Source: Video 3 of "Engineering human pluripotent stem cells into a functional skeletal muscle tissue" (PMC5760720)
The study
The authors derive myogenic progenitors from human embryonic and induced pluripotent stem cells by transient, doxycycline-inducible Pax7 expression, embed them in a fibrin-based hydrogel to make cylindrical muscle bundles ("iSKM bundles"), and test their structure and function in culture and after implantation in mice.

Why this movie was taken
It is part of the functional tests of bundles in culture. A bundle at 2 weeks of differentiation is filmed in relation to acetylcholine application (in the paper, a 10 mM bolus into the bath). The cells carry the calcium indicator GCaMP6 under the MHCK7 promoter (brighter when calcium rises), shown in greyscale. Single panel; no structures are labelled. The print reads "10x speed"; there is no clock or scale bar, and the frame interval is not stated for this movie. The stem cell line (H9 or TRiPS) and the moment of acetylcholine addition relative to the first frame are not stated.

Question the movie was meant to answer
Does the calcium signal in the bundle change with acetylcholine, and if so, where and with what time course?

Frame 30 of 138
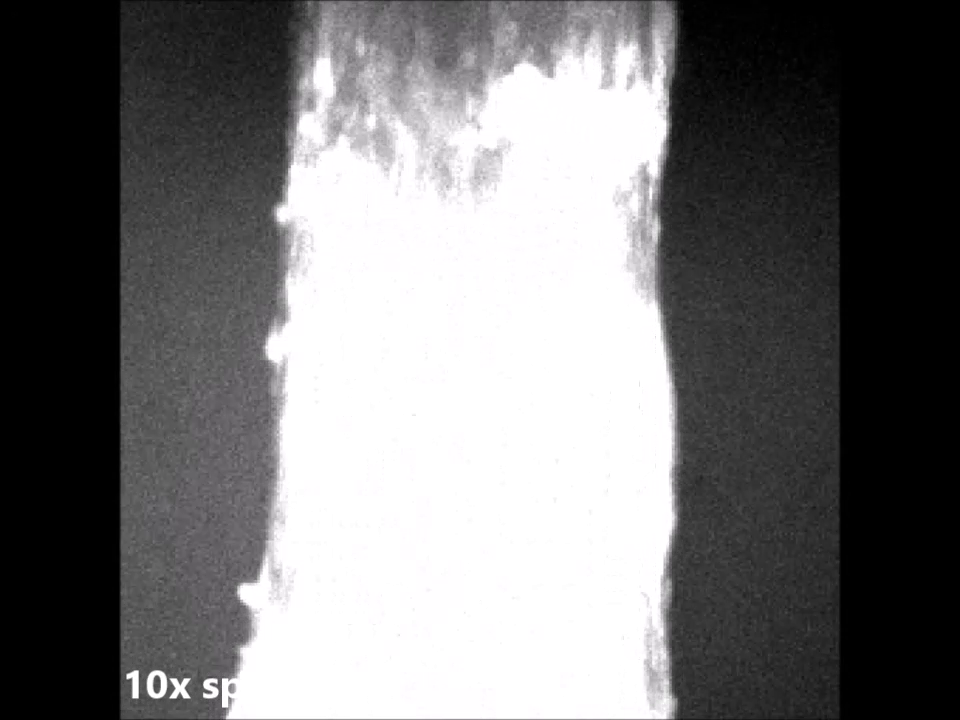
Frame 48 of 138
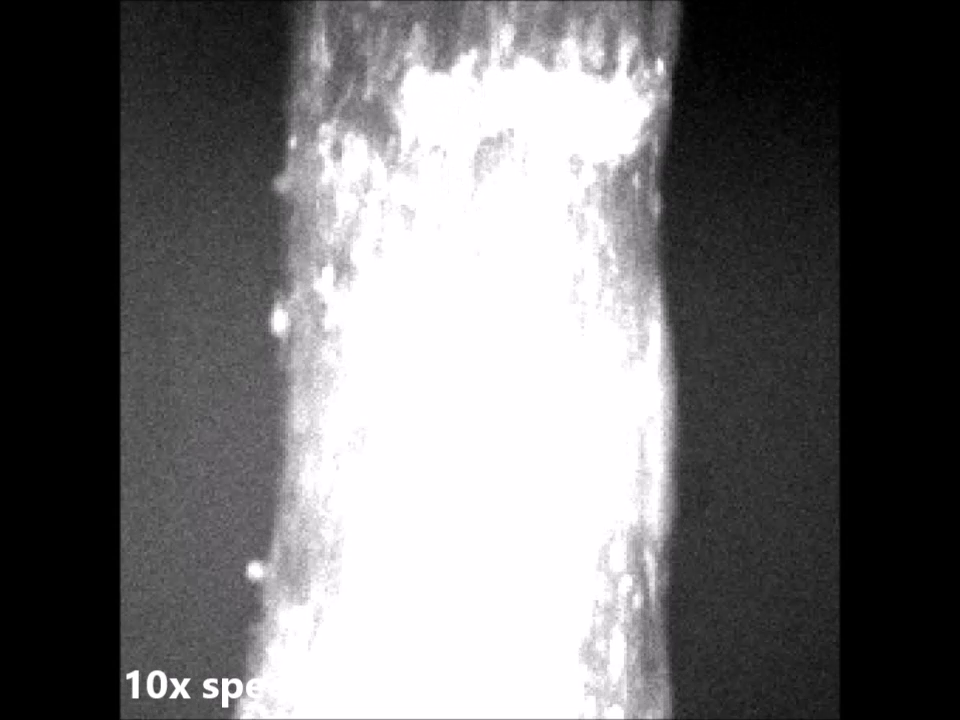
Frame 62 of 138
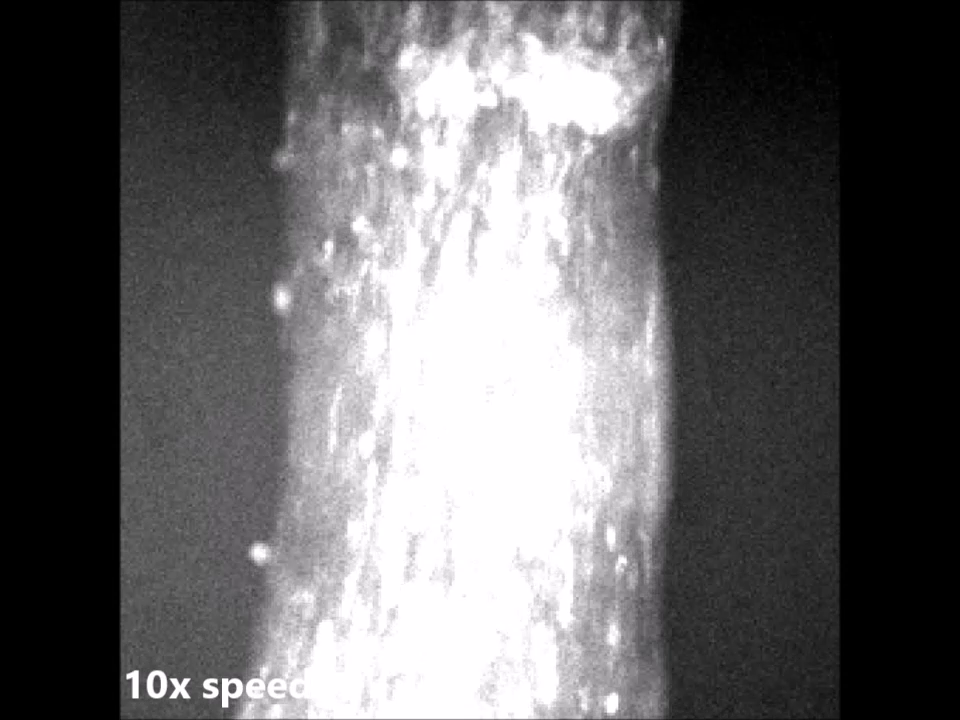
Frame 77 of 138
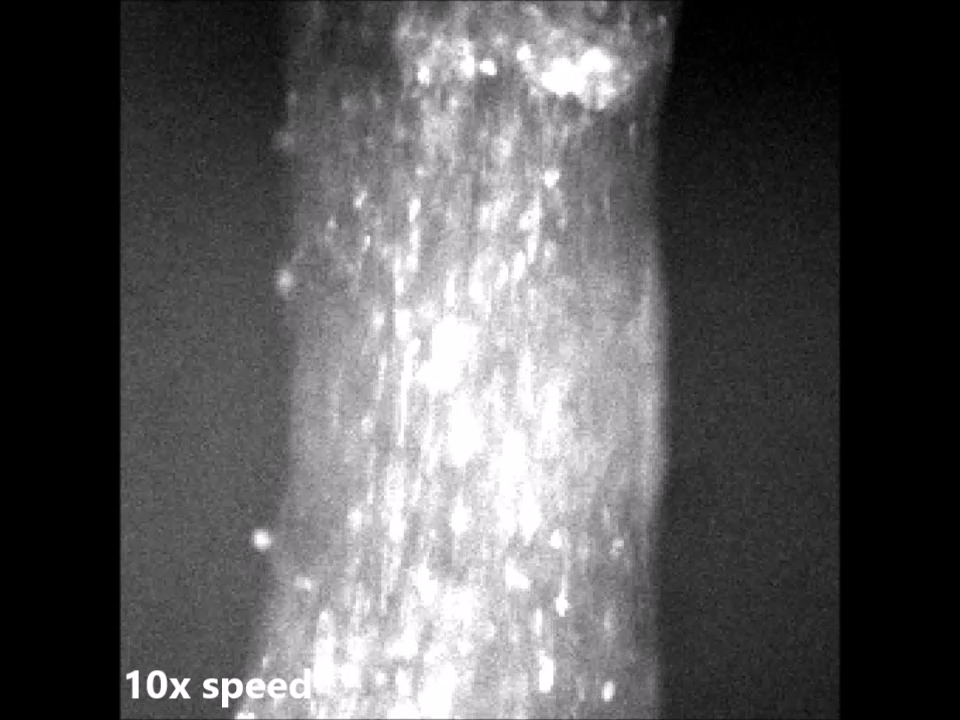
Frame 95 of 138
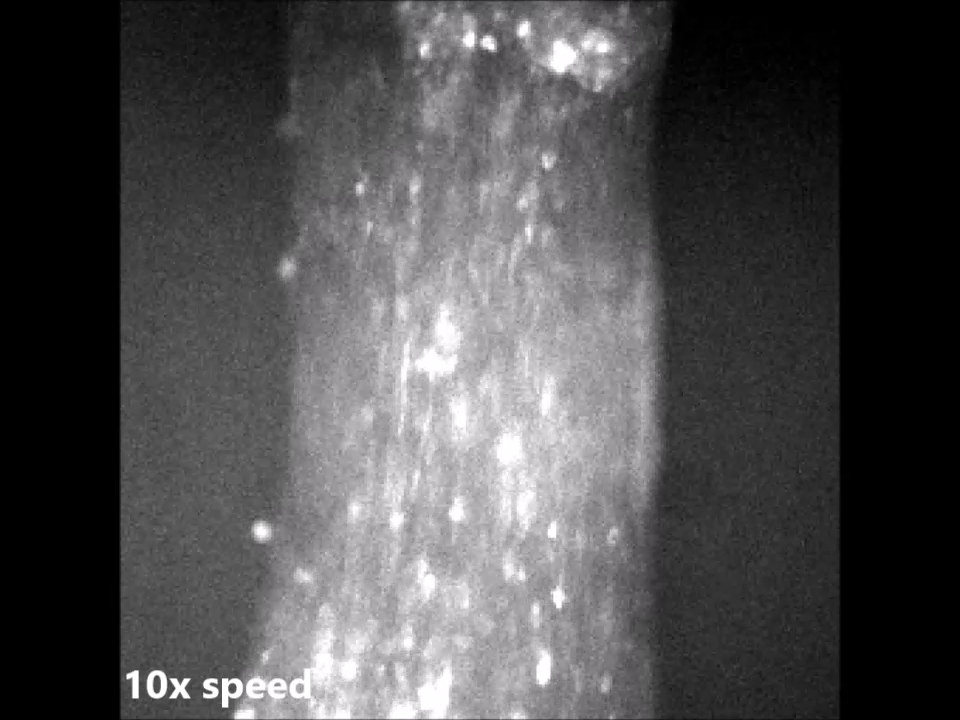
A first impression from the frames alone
The late band runs across the fibres as a scalloped transverse edge and later resolves into a row of compact cells plus a rounded cluster. Frames: the recruitment front settles at about frames 30-36 on an edge running across the bundle axis, with short axial fingers. It barely moves relative to the tissue while the band stays bright. From about frame 71 the band resolves into discrete round spots in a transverse row on one side and a ball-like clump on the other. A hazy clump is already there at frame 1. In frame 16 the clump side lights as a separate island ahead of the main front. Knowledge: myotubes lie along the axis, so a calcium boundary crossing many of them at one level is not expected from inward diffusion alone. Inference: this may be a structural seam, such as aligned myotube ends or a nodule of poorly fused muscle cells, with its own onset and slow clearance. Illumination falls off at this end and could sharpen the edge, but it does not explain the discrete cells.

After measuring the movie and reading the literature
Bright cell block, not a late-responding seam
In one lab-grown muscle bundle given acetylcholine, a compact block of bright, rounded-looking cells that was there before it lit up ends the film further above its resting brightness than nearly all other muscle in view, but its lateness and its slow clearing both disappeared when measured against uneven lighting and matched tissue.

The tests that went against the finding come first. The first reader saw a late band crossing the fibres, with its own onset and slow clearance. It is not late: when brightness is divided by the uneven illumination, the band passes the same threshold no later than the tissue just below in 11 of 11 columns, and earlier in 9. It looked late because display white is harder to reach in the dim end of the field. Higher resting brightness may help the clump side. Nor does it clear more slowly while that can be measured: from frame 91 to 138 it keeps about 0.50 of its above-rest signal, against 0.52 in 192 other patches. Before that the display is saturated. I had first argued for slow clearance and withdraw it.

What is seen is one object in one bundle. Acetylcholine makes the bundle contract, pulling this end about 120 pixels along and back; the block travels with it. Its pattern is recognisable in 5 of 5 frames tested before it saturates, better than one control patch, and the clump is brighter than its row at rest. Late, with little saturation, it has clear side and lower borders and more compact spots than tissue below. At the end it stands at about 1.6 times rest, against 1.25 elsewhere; 1 of 207 other patches reaches the clump median, though 42 reach its lowest patch. Focus and alignment may account for part of this.

Two borders had been merged. The scalloped edge of frames 30 to 36 is the upper border, which later leaves the view; the cells resolve in the lower part. Tissue beyond the upper border also responds, just below display white. Saturated cores with axial fingers also occur in Movie 2 and Fig. 4d without a seam, although the Movie 3 edge is steeper, so a real step is exaggerated by clipping.

In the one comparable movie, Movie 2, there is a bright cluster but no band, and its residual is ordinary. The paper shows this experiment only as bundle averages. The nearest paper opened, on primary human myobundles, uses the same assay; the passages read describe no such block.

The best reading, inferred, is a local nodule or patch of compact muscle cells, recruited with the rest. Whether the cells are poorly fused is untested; a seam is unlikely, because the block does not cross the left third of the bundle. Staining, even illumination and unsaturated imaging of the same block are the missing tests and cannot be run here.

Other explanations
1. Clipping plus vignette. As the cause of the lateness and much of the upper edge: p 0.8. FOR: a check (11 of 11 columns); the tissue above also rises; Movie 2 and Fig. 4d at 20 Hz show saturated cores with axial fingers and no seam. AGAINST, as cause of the whole object: upper edge steeper than Movie 2's, tissue-attached, late borders unsaturated; p 0.05.
2. Inward arrival of acetylcholine alone. Sets flank-to-core timing below the band (p 0.6). AGAINST: the band is not later than the tissue below it, and this does not explain a compact block.
3. Brighter or thicker tissue with ordinary kinetics, p 0.4. FOR: bright at rest; ordinary relative decay. AGAINST: end/rest 1.6 vs 1.25; a second bright cluster ended at 1.12, so brightness alone does not give the residual.
4. Local hypercontraction rounding the cells during the movie, p 0.15. FOR: strong contraction. AGAINST: pattern present at frames 8-13.
5. Focus change, p 0.25 for part of the residual and of the spot sharpness. FOR: clump hazy at frame 1, crisp late; the residual depends on alignment (1.3-2.4 by patch). AGAINST: the values are smoothed means.
6. Seam of myotube ends, p 0.08. AGAINST: the block stops at x about 400, leaving the left third uncrossed; axial fingers continue beyond.

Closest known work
Nearest opened: PMC4337710 (passages): primary human myobundles, same reporter, acetylcholine bolus blocked by tubocurarine. Same assay and whole-bundle mean; the passages read describe no local block.
PMC6516829 (opened, passages): GCaMP6 3D human muscle imaged at 0-3 s after acetylcholine; same kind of test; no local block in the passages read.
PMC5760720 (source, opened, passages): same movie, bundle mean only.
PMC5344230 (abstract in search only): myonuclear sacs and collapsed mouse myotubes after Met expression; similar in shape at most, different cause.
PMC10656354 (search listing only): says high-quality, pure hiPSC 3D muscle has been hard to obtain.
Left as new: only the description of one block in one bundle.

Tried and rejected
Own or late onset: rejected by the illumination-normalised threshold; my first check with saturation frames was biased by illumination and compared with rows partly inside the block. Slow clearance: my first reading (2.1x) did not survive patch-matched decay. Camera-fixed edge: rejected as a full account. Single edge throughout: rejected. Same band in Movie 2: not found. Two bead tracks and one strip track failed (stuck at margins or low correlation) and were not used. Same bundle in Movies 2 and 3: cannot be decided.

